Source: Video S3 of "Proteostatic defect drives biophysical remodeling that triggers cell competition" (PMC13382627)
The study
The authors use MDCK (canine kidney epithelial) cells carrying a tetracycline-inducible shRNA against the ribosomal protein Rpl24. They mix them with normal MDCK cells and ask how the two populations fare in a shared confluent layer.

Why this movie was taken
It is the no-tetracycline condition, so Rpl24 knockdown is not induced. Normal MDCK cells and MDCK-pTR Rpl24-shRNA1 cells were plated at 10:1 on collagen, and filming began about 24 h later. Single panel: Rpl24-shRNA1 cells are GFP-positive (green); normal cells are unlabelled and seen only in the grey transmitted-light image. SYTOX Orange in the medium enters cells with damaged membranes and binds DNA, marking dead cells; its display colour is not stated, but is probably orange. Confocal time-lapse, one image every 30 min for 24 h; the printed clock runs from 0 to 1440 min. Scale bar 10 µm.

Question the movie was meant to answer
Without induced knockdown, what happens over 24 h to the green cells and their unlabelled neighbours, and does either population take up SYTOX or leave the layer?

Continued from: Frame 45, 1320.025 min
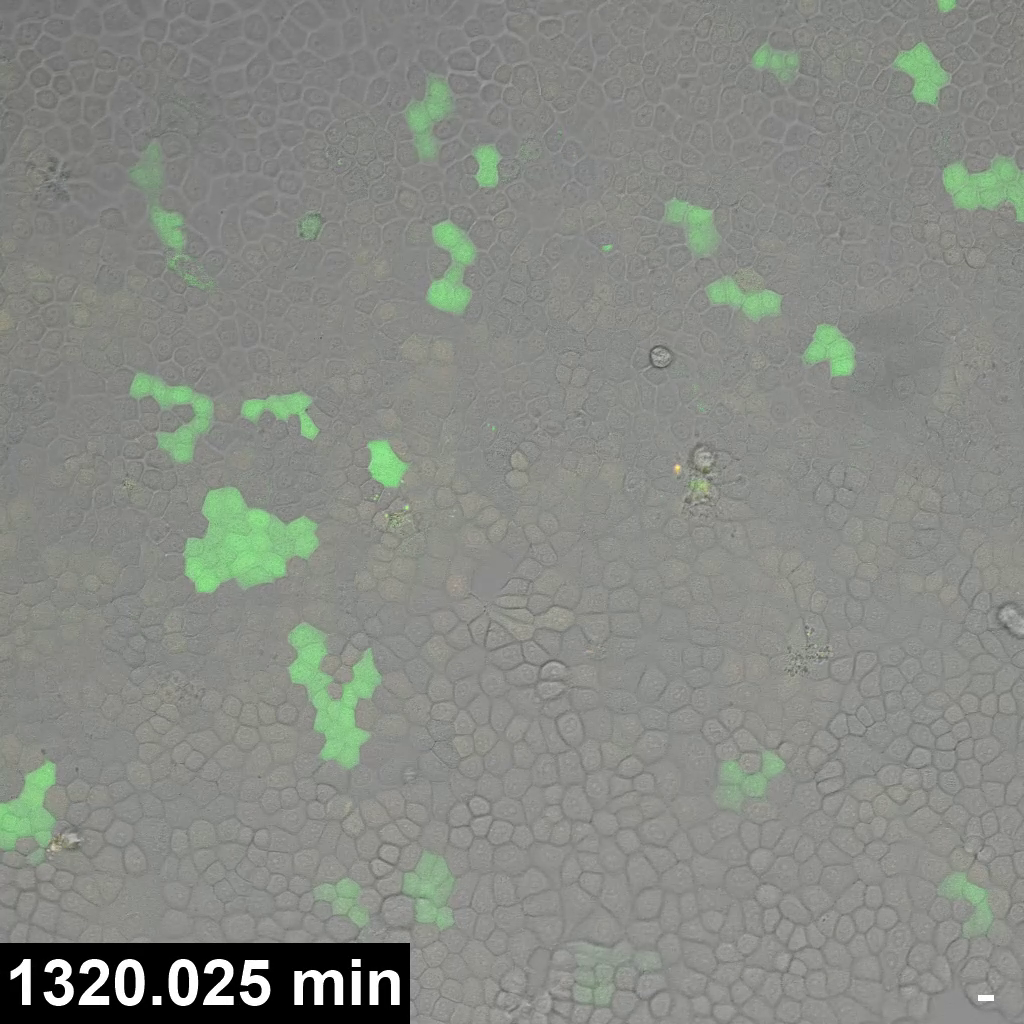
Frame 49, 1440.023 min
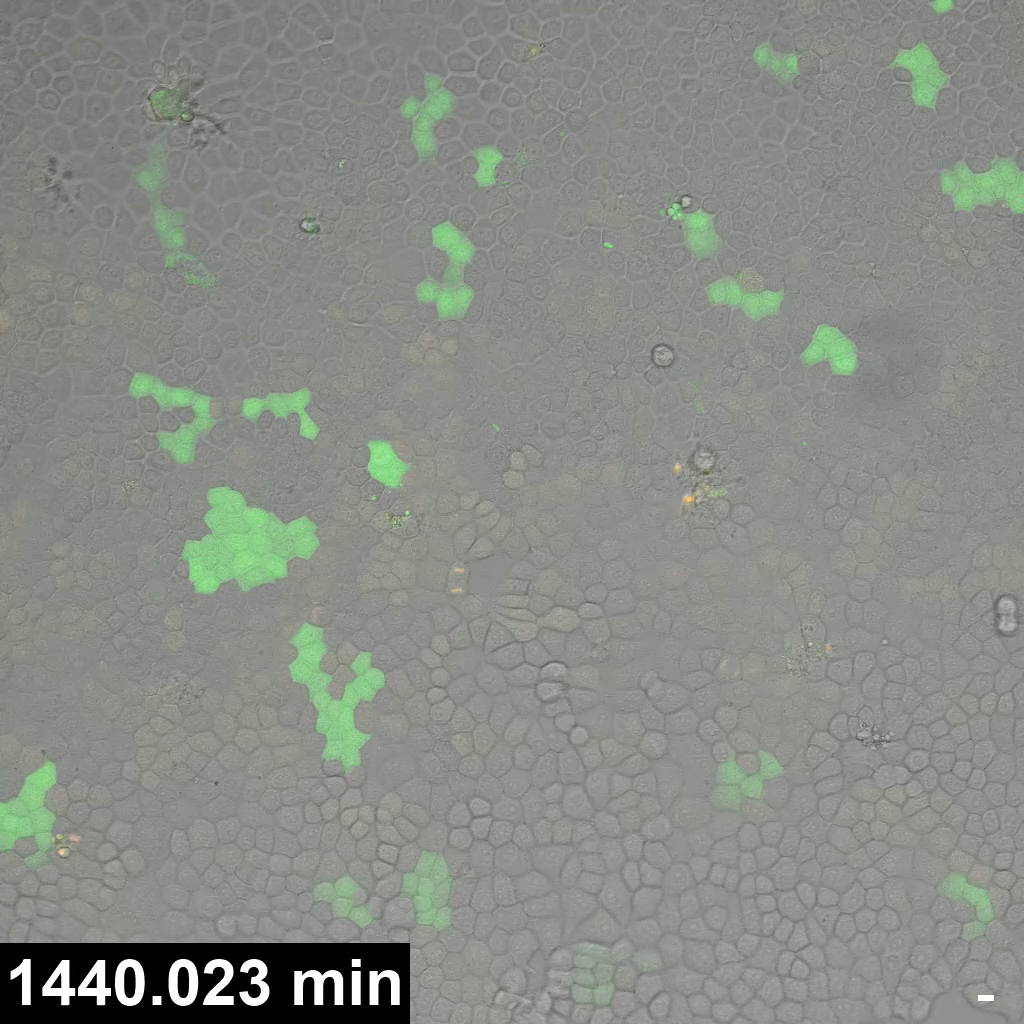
Uninduced GFP-positive cells end the 24 h dividing and mostly retained, but two now die. In one clone of the upper sheet, one cell is intact at 1410 min and by 1440 min is a cluster of bright GFP-positive blebs beside a refractile body, which fits apoptosis; the rest of the clone survives. The isolated granular GFP-positive cell shrinks at 1380 min, and from 1410 min it is a small refractile body, probably dying too. Neither shows SYTOX. At least three other GFP clones gain lobes, including the V-shaped and the largest, probably by division.

Normal cells also both die and divide. In the upper sheet a large flat cell contracts into a granular, blebbing mass by 1410 min with its neighbours stretched toward it, and another cell far from any clone is fragments by 1440 min. SYTOX-positive points strengthen at the blebbed remnant and appear at the older granular one, supporting late leakage. A tinted normal pair becomes about four cells by 1410 min. Several living cells now show tinted chromosomes: one beside the gap has a metaphase-like plate at 1380 min and is two cells at 1410 min, and another has two parallel anaphase-like bars at 1440 min. Faint SYTOX-like signal therefore does not by itself mark death; dye at a low level seems to reach DNA in cells that still divide.

Scattered loss in both populations, with GFP-positive clones persisting, argues against consistent elimination without induction, though matched tetracycline data are needed to judge Rpl24's effect.

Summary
MDCK cells form an adhesive sheet that closes gaps by spreading and dividing, and loses cells through death or extrusion. At 0 min, GFP-positive cells formed scattered, flat clones in an incompletely closed layer. Both populations divided throughout: GFP-positive cells from 30 to 60 min, with a burst at 900 to 960 min, and a normal cell almost enclosed by a GFP-positive ring at about 420 min. Daughters usually flattened back into the layer. The total GFP-positive area rose by roughly a third over 24 h, and the main gap shrank to a few per cent of its starting area.

Deaths were scattered. Two granular cells, probably normal because they were much dimmer than most GFP-positive clones, fragmented at about 210 and 540 min. The members of a weakly attached normal pair collapsed at about 870 and 990 min, the second with SYTOX. A normal cell touching the left-edge clone died at about 1050 min. More unlabelled cells fragmented at 1230 to 1440 min, and two GFP-positive cells died at 1410 to 1440 min. Two rosette-like figures among large normal cells (720 and 1050 min) left no corpse: the first was a division and the second probably an attempted one. Most GFP-positive clones were still present at the end, probably because their protein synthesis was not impaired, although Rpl24 was not measured.

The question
Without induction, GFP-positive cells persist and divide beside dividing normal neighbours, with no consistent elimination of either population. Compare 0, 360, 690, 990 and 1440 min: nearly all the same clones remain, and several have gained cells. In the paper's induced movie with the same layout, GFP-positive area instead falls by about 40% over 24 h, with many GFP-positive beads and several times more SYTOX-positive sites, so the persistence seen here is not simply a property of this assay. Mixing alone can be harmful, since a few MDCK sub-clones die beside their parental cells [PMC4511643], so this control is informative. SYTOX marks few sites: settled debris (60 to 660 min), remains beside the lone bright cell (780 min onward), the last of the round pair (990 min), a body touching the left-edge clone (1080 min) and older remnants late on. No intact GFP-positive cell clearly takes up dye, and the two that die late are SYTOX-negative. Apical extrusion is only inferred, best at the left-edge body. Persistence is answered clearly, but relative death and extrusion rates only partly: some dead cells lack identity, and this is one field.

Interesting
1. SYTOX often lags behind fragmentation. One cell breaks up at about 210 min, but SYTOX lies beside its remnant only from about 1110 min and within it from about 1410 min; another takes about four hours (540 to 780 min). The left-edge cell and the last of the round pair take up dye within about 30 min of collapse. This suggests that some cells die by apoptosis with later leakage and others rupture early, so SYTOX alone may undercount deaths. Faint SYTOX-tinted chromosomes in dividing cells late in the movie warn of the opposite error. Fairly sure; test with a caspase-3 reporter plus SYTOX.

2. The lone bright GFP-positive cell never visibly divides in 24 h, while many other clones do. It could be arrested, senescent or polyploid, or simply slow-cycling. The absence of division is fairly sure, the cause unknown; test with a FUCCI cell-cycle reporter, DNA content and longer filming.

3. GFP-positive clones stay angular and branched rather than compacting: the V-shaped clone keeps its arms, and the ring opens on one side within the first few hours, before the normal cell inside it divides. Rounding normal neighbours press hollows into GFP-positive cells, which then recover. This suggests that normal and uninduced cells have similar junctional tension and adhesion, allowing them to intermix. Shape is clear, mechanism a guess; test by laser-cutting junctions within and between populations, with and without tetracycline.

